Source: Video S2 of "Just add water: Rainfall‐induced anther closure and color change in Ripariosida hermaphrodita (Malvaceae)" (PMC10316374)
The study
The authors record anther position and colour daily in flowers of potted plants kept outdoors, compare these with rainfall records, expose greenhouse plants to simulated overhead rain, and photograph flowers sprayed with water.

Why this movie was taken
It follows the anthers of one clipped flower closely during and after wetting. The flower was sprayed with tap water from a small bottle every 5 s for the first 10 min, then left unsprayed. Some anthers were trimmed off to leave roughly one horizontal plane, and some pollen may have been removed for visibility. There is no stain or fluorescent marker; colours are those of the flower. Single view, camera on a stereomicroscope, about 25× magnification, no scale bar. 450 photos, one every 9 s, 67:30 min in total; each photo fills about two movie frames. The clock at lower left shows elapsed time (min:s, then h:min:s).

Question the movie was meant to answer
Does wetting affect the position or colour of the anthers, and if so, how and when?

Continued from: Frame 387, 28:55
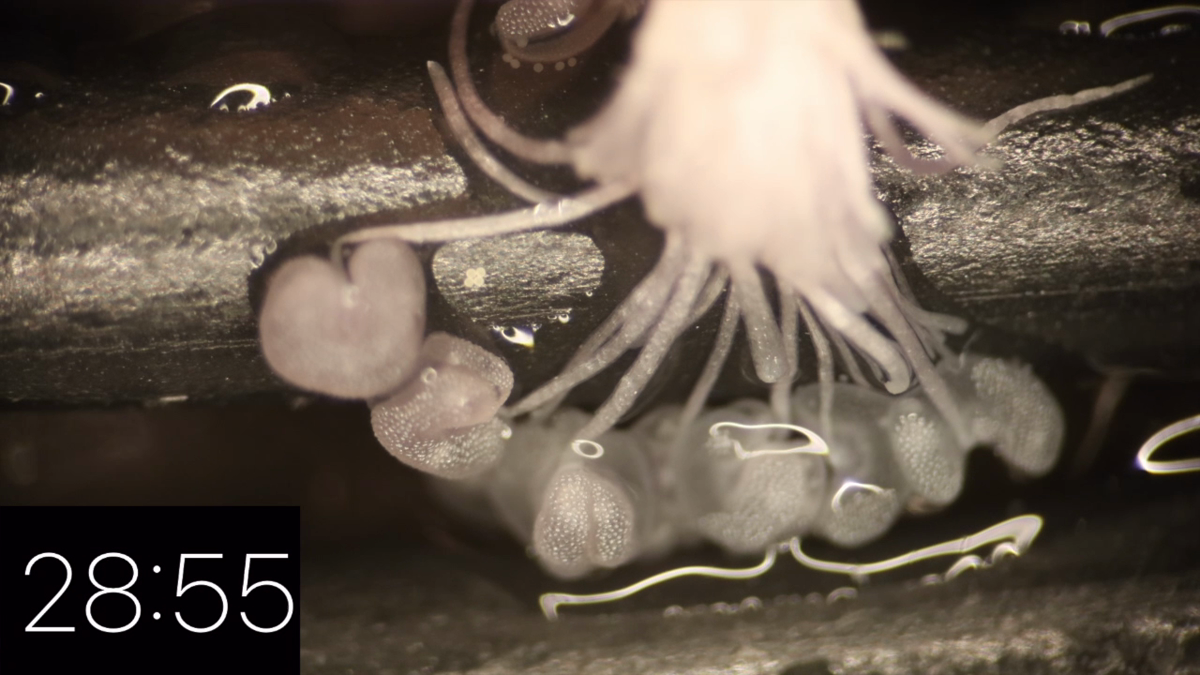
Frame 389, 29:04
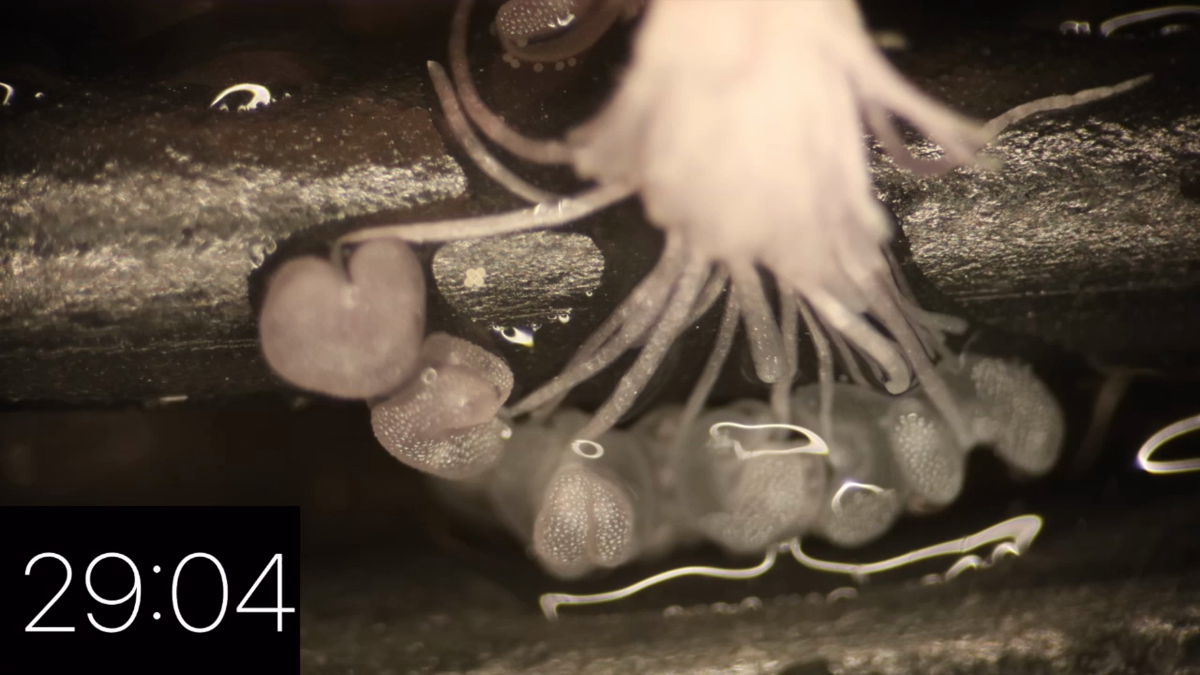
The anthers did not visibly change over these 9 s. The kidney-shaped anther keeps the same notch at its filament, the furrowed anthers stay shut with no pollen reappearing, and the filaments hold their arch. The water jacket around the middle anthers also keeps its edge, so those walls are probably still saturated and their endothecium has no drying force to bend it back.

The kidney-shaped anther looks marginally warmer in tone, but the staminal column and background shift the same way, so this is camera colour and not returning pigment.

The lack of movement fits a wall that follows its water content, which is changing too slowly to register in seconds. It does not tell us whether the walls can still reopen; that needs the surface water gone and the tissue itself drying.

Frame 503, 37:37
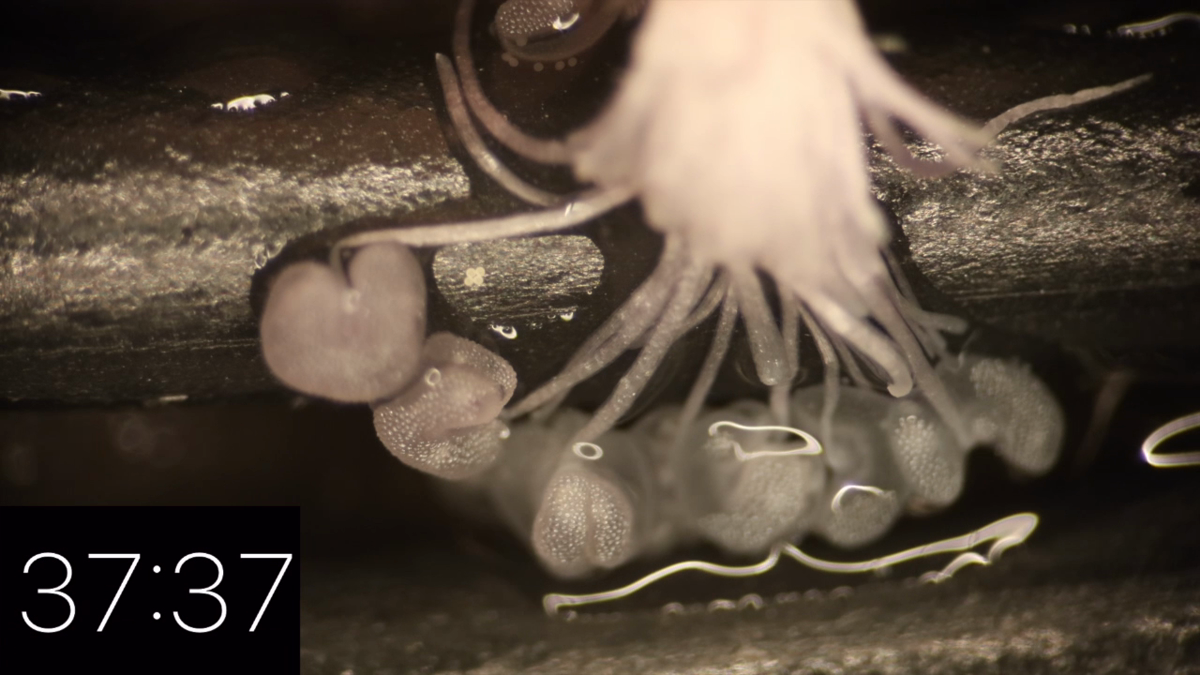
The anthers remain closed more than 27 minutes after spraying stopped, and their walls are probably still too wet to bend back. Free water keeps leaving the more exposed places: the last remnant between the left anthers and the column shrinks to specks, and droplets nearby flatten. A hooked, bare filament above the right-hand anthers starts to pale along its length, and its tip emerges from the film. The middle anthers, however, stay in their water jacket, whose lower edge draws in only slightly, so evaporation still appears to set the pace.

The kidney-shaped anther may part a very little more at its filament notch, at the limit of what can be measured, and keeps its width; the anther beside it shifts very slightly while keeping its folds shut. Such changes suit early water loss from the wall or easing capillary pull, but neither is dehiscence: no slit opens, no pollen clumps reappear, and the purple does not return.

Most filaments hold their arch. The bare one left of the column keeps moving gradually upward and toward its neighbour, more likely pulled by the retreating water than by a filament response, and the column sinks slowly.

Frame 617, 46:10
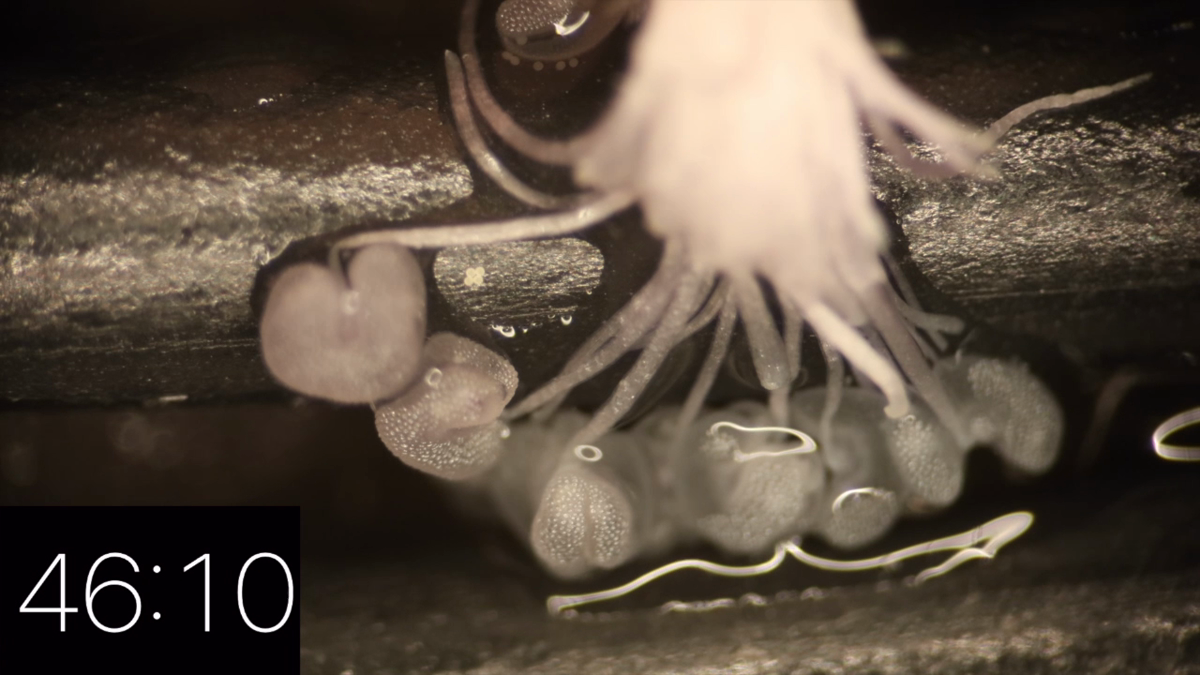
The anthers stay shut more than 36 minutes after the last spray, but drying has now reached part of the staminal tissue. A bare filament above the right-hand anthers, already paling from its base, turns pale and opaque along the rest of its length abruptly, mostly between 40:28 and 40:37, and its tip drops at the same moment. Its water film has probably broken, so light scatters from an air-exposed surface. A jump within 9 s fits release from capillary pull better than active bending, and neighbouring filaments largely keep their arch.

The anthers below lag behind: the water jacket holds nearly the same edge around them, probably keeping the endothecium saturated. The kidney-shaped anther has little free water left around it, yet it stays plump, with its notch almost unchanged and its width within about 3% of its value when spraying stopped. Its own tissue water may therefore be delaying reopening, though loss of the bending mechanism cannot be excluded. No slit opens, no pollen clumps reappear and the purple does not return.

The column sinks further while most anthers stay put, so the filaments between them are slowly lowered onto the wet anther row.

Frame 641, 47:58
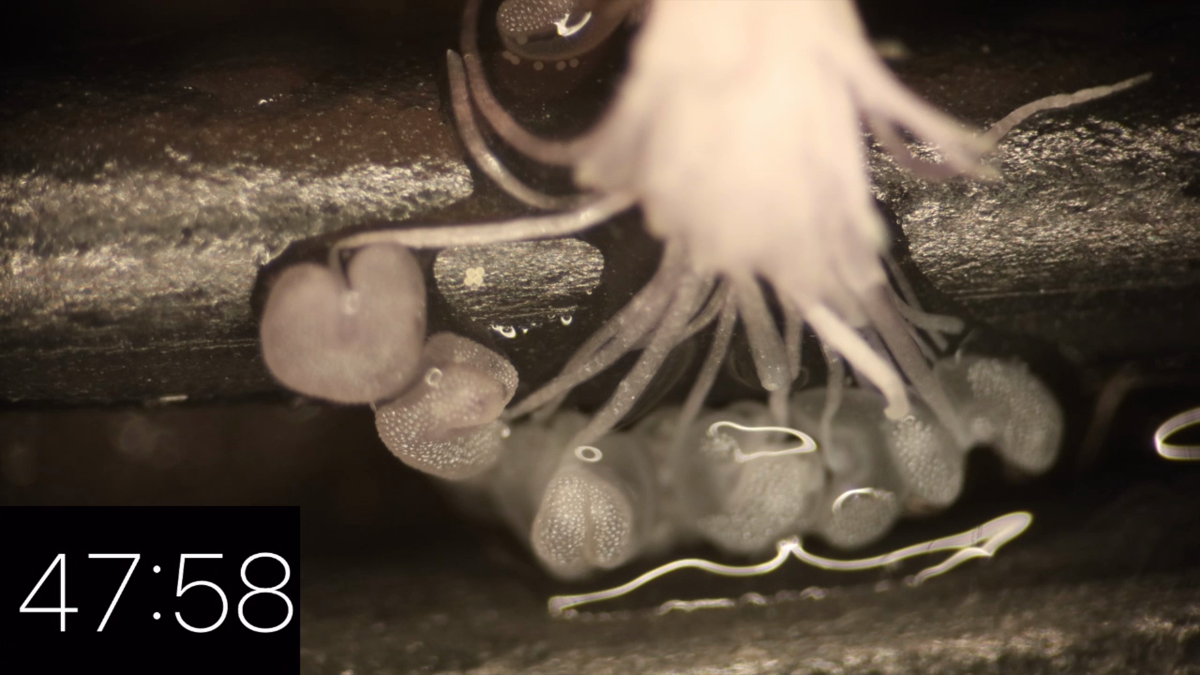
The anthers did not visibly move over these 108 s: nearly 38 minutes after the last spray they remain closed, with no slit opening, no pollen reappearing and no return of purple. The kidney-shaped anther keeps its plump lobes and the same notch at its filament, so any water it is losing is too little to bend the wall measurably in this time.

The bare filament that turned opaque earlier stays pale and in place, which fits a surface that has lost its water film and not rewetted. Its neighbours remain grey and translucent, and the anthers just below it remain in their water jacket, whose edge barely retreats. Drying is therefore still patchy, and the jacketed endothecium is probably saturated. The exposed left anthers remain the better test of whether the hinge can reverse, and so far they give no answer.

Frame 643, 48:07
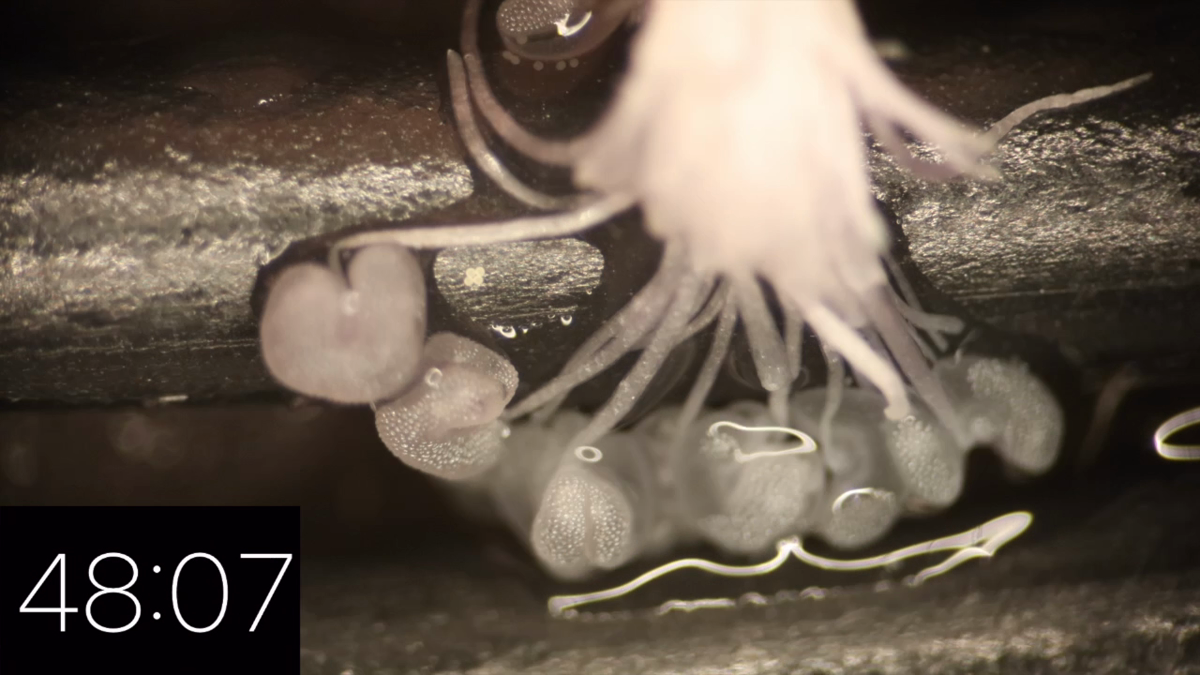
The anthers did not visibly move over these 9 s. They remain closed about 38 minutes after the last spray, with the kidney-shaped anther keeping its outline and filament notch, its dotted neighbour keeping its folds, and no slit or pollen appearing. The kidney-shaped anther looks marginally different in tone, but the surroundings shift as well, so this is no evidence of returning pigment.

The water jacket keeps its edge around the middle and right anthers, and the opaque bare filament among the still-translucent ones has not rewetted. The tissue is therefore still drying patchily and too slowly to register in seconds, and the walls are probably still too hydrated for the endothecium to pull them open. So brief a pause cannot separate a delayed reopening from a hinge that no longer works.

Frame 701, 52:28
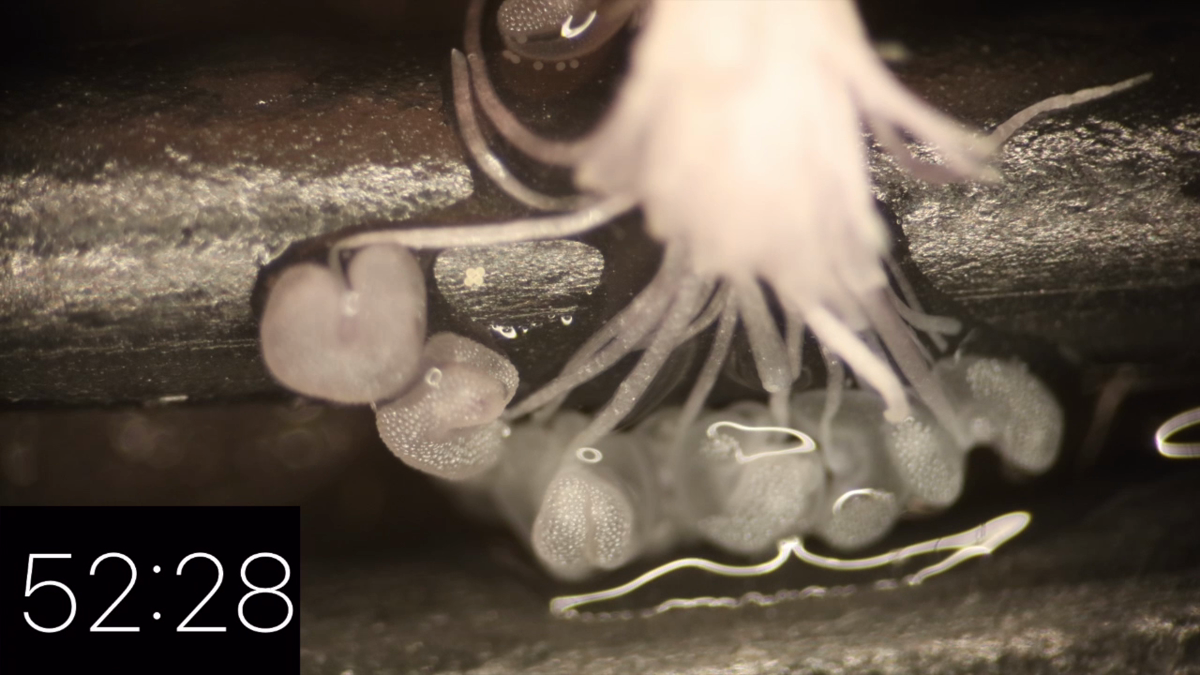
The anthers remain closed more than 42 minutes after the last spray, with no visible movement over these four minutes. The kidney-shaped anther stays plump and keeps its filament notch, its dotted neighbour keeps its folds, and the two-lobed anther keeps its furrow. No pollen clumps reappear, and the slight shifts in tone are shared with the surroundings, so purple has not returned.

The water jacket persists around the middle and right anthers, with only slight changes along its lower margin, so their endothecium probably still lacks the drying force needed to bend back. The more exposed left anthers have also stopped changing measurably: the slow parting at the notch seen earlier has not continued visibly. That pause gives no support for reopening being under way, and fits walls still holding tissue water, although a hinge that no longer works would look the same. The opaque bare filament stays pale and in place, so drying remains patchy.

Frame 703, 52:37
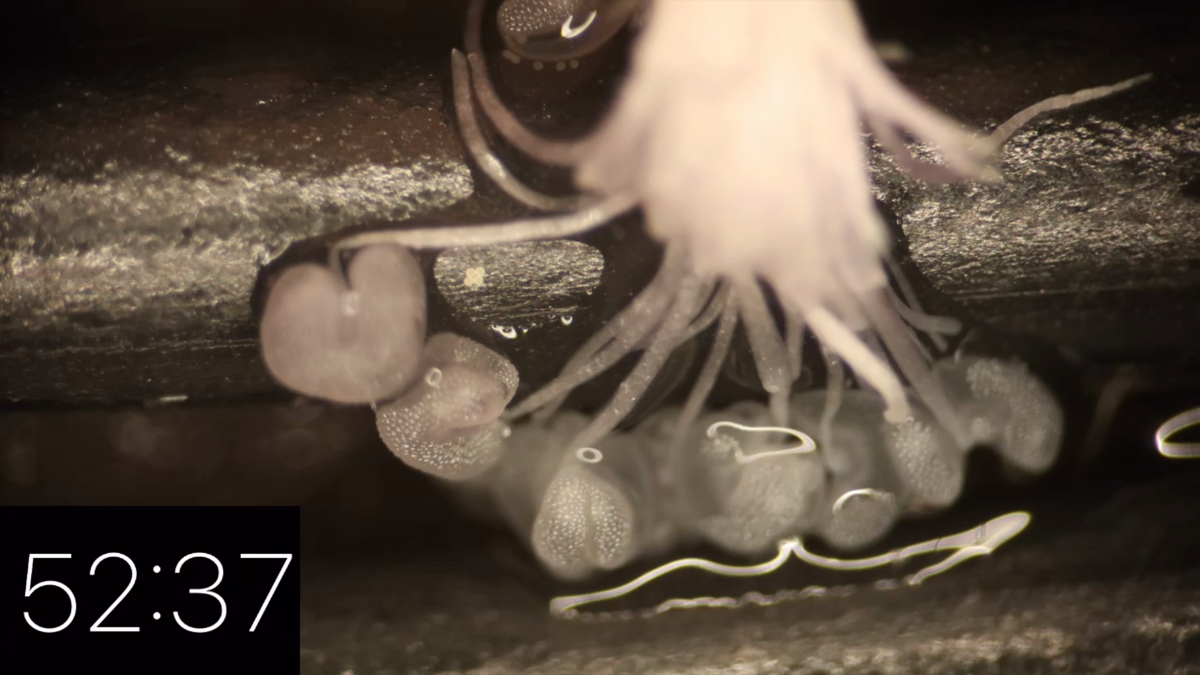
The anthers did not visibly move over these 9 s and remain closed almost 43 minutes after the last spray. The kidney-shaped anther keeps its plump lobes and filament notch, its dotted neighbour keeps its folds, the two-lobed anther keeps its furrow, and no pollen reappears. The kidney-shaped anther looks slightly duller and warmer, but the staminal column and surroundings shift the same way, so this is not evidence of a pigment change.

The water jacket keeps its edge around the middle and right anthers, whose endothecium is therefore probably still too wet to bend, and the opaque bare filament has not rewetted. Closure took tens of seconds once water arrived, so a 9 s pause would have been informative then; during slow evaporation it says little. Whether the exposed left anthers are merely still hydrated or can no longer reopen remains undecided.

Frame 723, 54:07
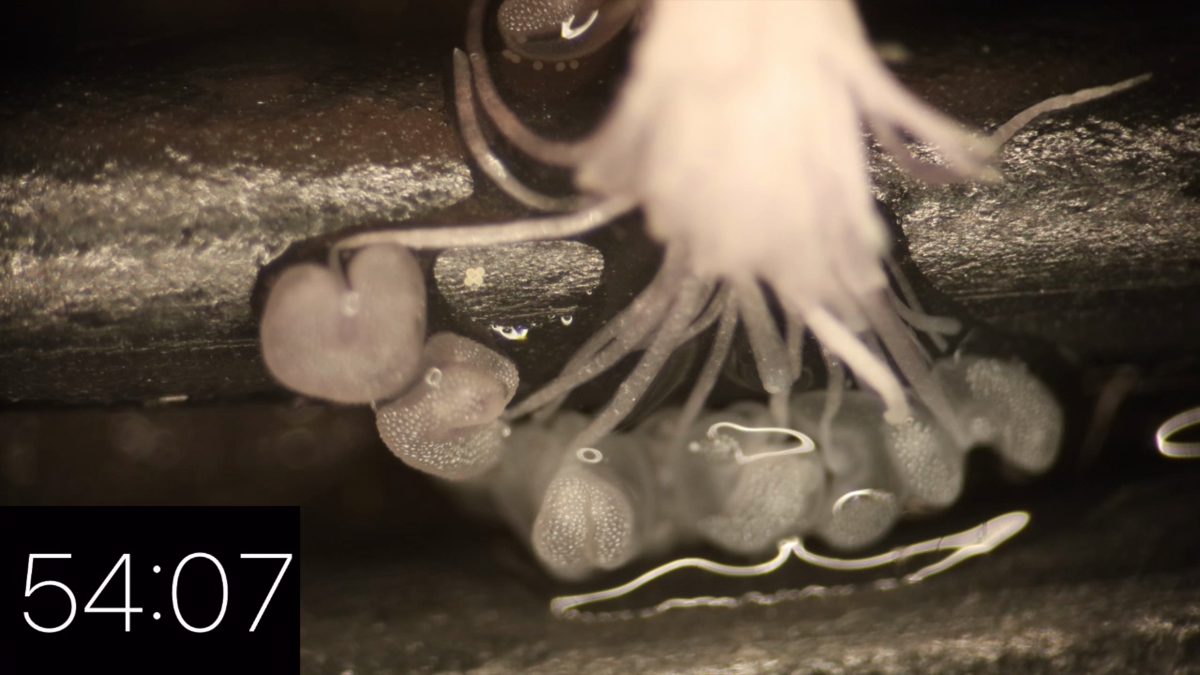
The anthers did not visibly move over these 90 s and remain closed about 44 minutes after the last spray. The kidney-shaped anther keeps its plump lobes and filament notch, its dotted neighbour keeps its folds, and the two-lobed anther keeps its furrow. No pollen reappears, and the small tone shifts are shared with the staminal column, so the purple has not returned.

The middle and right anthers stay in their water jacket, and only a glint on a small water remnant beside the left anthers changes slightly. A stationary jacket edge does not prove that evaporation has stopped, because a film pinned at its margin can thin without retreating. Even so, the jacket is probably still thick enough to keep the endothecium beneath it saturated. The exposed left anthers, which have little free water around them, probably still hold water in their own tissue, but nothing here rules out a hinge that can no longer reopen.

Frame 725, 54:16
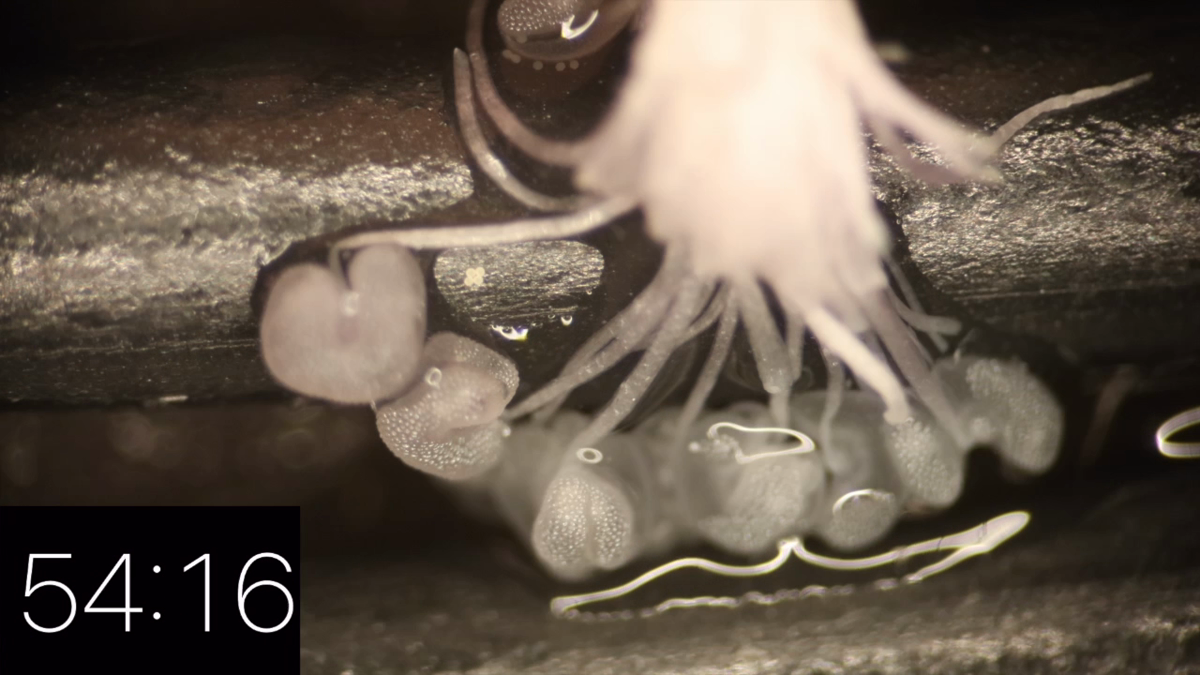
The anthers did not visibly move over these 9 s and remain closed just over 44 minutes after the last spray. The kidney-shaped anther keeps its plump lobes and filament notch, the two-lobed anther keeps its furrow, and no pollen reappears. The kidney-shaped anther looks brighter and less yellow, but the staminal column shifts the same way, so this is camera tone and not pigment returning.

A small, darker pink patch persists just below the kidney-shaped anther's filament attachment. It may be connective tissue that kept more pigment or is simply thicker, so paling was probably not uniform even within one anther.

The water jacket keeps its edge around the middle and right anthers, whose endothecium is probably still too wet to bend. The interval is too short to tell whether the exposed left anthers are merely slow to dry or unable to reopen.

